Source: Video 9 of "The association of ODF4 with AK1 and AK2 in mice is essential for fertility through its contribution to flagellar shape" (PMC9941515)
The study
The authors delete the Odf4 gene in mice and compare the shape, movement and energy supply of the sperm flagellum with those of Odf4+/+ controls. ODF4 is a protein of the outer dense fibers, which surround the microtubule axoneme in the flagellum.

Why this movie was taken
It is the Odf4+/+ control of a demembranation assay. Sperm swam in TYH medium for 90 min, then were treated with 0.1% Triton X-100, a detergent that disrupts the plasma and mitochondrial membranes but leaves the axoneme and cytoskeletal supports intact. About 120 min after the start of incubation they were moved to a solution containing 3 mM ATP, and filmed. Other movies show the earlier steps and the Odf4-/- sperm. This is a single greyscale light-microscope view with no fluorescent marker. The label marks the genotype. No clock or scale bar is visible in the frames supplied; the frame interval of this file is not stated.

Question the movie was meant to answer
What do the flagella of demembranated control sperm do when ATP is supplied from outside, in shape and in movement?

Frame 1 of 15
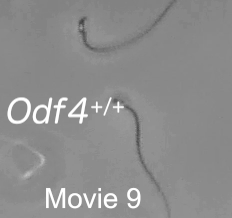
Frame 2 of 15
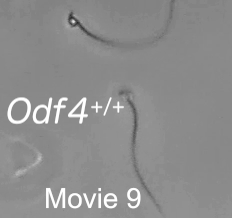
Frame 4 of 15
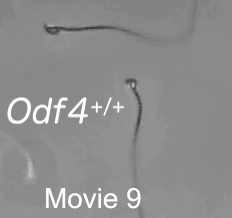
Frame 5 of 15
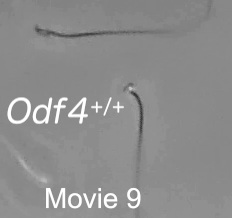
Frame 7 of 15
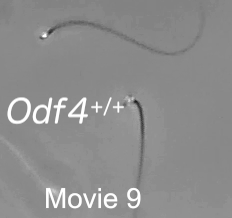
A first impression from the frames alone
The hook appears to change sides, so the two deep basal bends at the start and end may have the same sense relative to the cell. Seen: facing along the cell toward the head tip, the hook appears on the right in frames 1-4 and on the left in frames 12-15, after a small, bright, edge-on-like head in frames 6-11. The deep basal bend is concave toward the hook side both at frame 1 and at frames 13-15, although the two bends are opposite in the image. The weak basal bend at frames 3-4 is concave away from the hook. Inference: both deep bends may be pro-hook, and the inequality noted in the summary (deep in one sense, shallow in the other) may be a regular pro-hook bias hidden by rolling. The earlier count of basal reversals was made in image coordinates and would need redoing in the cell's own frame. Established: mouse sperm show distinct pro-hook and anti-hook asymmetries under different signalling conditions. Such a bias after Triton extraction would place at least part of the asymmetry in the axoneme and accessory structures. The hook is only a few pixels wide, so confidence is moderate.

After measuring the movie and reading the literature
Membrane-stripped mouse sperm roll between hookward bends
In one short clip, two of two readable mouse sperm, stripped of their membranes and restarted with ATP, each turn over once, and the deep tail-base bends that look opposite on screen point to the same side of the cell, the hook side, although whether this is a lasting preference is untested.

What could not be tested comes first. The clip has 15 frames and about one roll per cell, so a regular pro-hook bias cannot be shown. A deep bend of the upper sperm at frame 8 (73 degrees) falls when its hook is unreadable, and may be anti-hook. One comparison went against a general bias: an intact control held by its head (Movie 3) bends up to 102 degrees anti-hook near the base and at most 16 pro-hook over the same length.

A mouse sperm head carries a hook on one side, so a tail bend can be called pro-hook (concave toward the hook) or anti-hook however the cell lies. The reader proposed that the upper sperm rolls and that its two deep basal bends, opposite on screen, have the same sense in the cell. The pixels bear this out. The hook is on the right in frames 1-5 and left in frames 11-15, with a bright, narrow or foreshortened head between. The bend is pro-hook by 90 degrees at frame 1 and 69-98 at frames 13-15. Frame 3 is anti-hook by 26; frames 4, 5 and 11 are flat.

The lower sperm is a second case the reader did not use. Its hook also changes side, and its basal bend is pro-hook in 13 of 13 readable frames, 30-48 degrees before the roll and 48-98 after it, with the label masked. Thus 2 of 2 scored cells agree, and in the lower one the reversal seen on screen coincides with the roll.

Other movies narrow this. Two immotile demembranated sperm without ATP curve gently anti-hook, 15-36 degrees, so detergent alone did not set those tails toward the hook (Movie 7). The two intact held controls disagree: Movie 5 favours pro-hook, 82 against 29 degrees, Movie 3 anti-hook. The Odf4-/- Movie 10 is too obscured to count. The seen part is therefore roll plus same-side bends in two cells. An axonemal cause, and independence from calcium, are inferred from the recipe: ATP and EGTA, no listed cAMP.

The source paper judges this assay by eye and reports forward progression only (Fig. S10); Fig. 8 calls control movement symmetric. Rolling of Triton-extracted mouse sperm is published (PMC9502204). Intact sperm rolling between orientations, with extreme proximal curvature in each, is published too (PMC4354980), and so is pro/anti-hook switching (PMC3854790). What remains is a small new case: hook-signed bends across a roll in two demembranated cells. Tracking hook and curvature in the original high-speed recordings would settle it.

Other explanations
1. Head pitch or focus mimics a change of hook side. Against: hook resolved on both sides in two cells, with the head body bulging to the other side. 5%.
2. Sampling: the hook can be read only in some phases, so equally deep anti-hook bends hide during rolls. For: upper f8, 73 degrees unassigned; intact Movie 3 shows deep anti-hook bends do occur in control sperm. Against: lower cell bends only 18-30 degrees at its roll. About 40% as the reason the bias looks one-sided.
3. Individual variation: two cells from one clip happen to be pro-hook. For: the two intact cells disagree (Movies 5 and 3), though both are held. 35%.
4. Passive set curvature after Triton. Against: 2 of 2 immotile cells are anti-hook, but other cells. 10%.
5. Wall contact or partial sticking shapes the bend. Chamber depth not found in the text; not tested. 10%.
6. Incomplete demembranation. Against: paper reports immotility until ATP is given; not tested per cell. 10%.
These overlap and do not sum to one.

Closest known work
PMC9502204 (opened, passages), nearest for the preparation: mouse sperm extracted with 0.1% Triton and reactivated with ATP plus cAMP and ADP, EGTA present, roll between left and right cheek with bright head flashes. Same rolling after detergent; differs in added cAMP, and passages read sign no bend by hook.
PMC4354980 (opened, passages), nearest for the pattern: intact mouse sperm roll in step with the beat so that an asymmetric beat gives a straight path; hyperactivated sperm show extreme proximal curvature midway in each orientation and a linear waveform with bright head between. Differs in being intact; bends not named pro/anti-hook in passages read.
PMC6023239 (opened, passages): out-of-plane waves and alternating roll chirality; bears on the unassigned f7-9 bend.
PMC3854790 (opened, passages): capacitated intact wild-type mouse sperm switch between pro- and anti-hook; summarises that CatSper calcium entry favours pro-hook and store release anti-hook. This fits the disagreement of Movies 5 and 3. It cites Lindemann and Goltz 1988 on calcium and curvature in Triton-extracted rat sperm, not opened (not found).
Left as new: only hook-signed bends, across a roll, in two demembranated mouse sperm without listed cAMP.

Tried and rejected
Splices or repeats: none. Label interference in the lower cell: masked and retraced, bends smaller but same sign. Neck placement: ranges given; f4, f5 and f11 of the upper cell called flat. Scale difference of Movie 7: rescaled window, same sign. My first-version statement that the bias is already present before extraction: withdrawn, because Movie 3 is deeply anti-hook. Movie 10 as replicate: rejected for blur and label. Beat or roll rate in seconds: frame interval unknown. Assigning f7-9 by interpolating the roll: not possible.

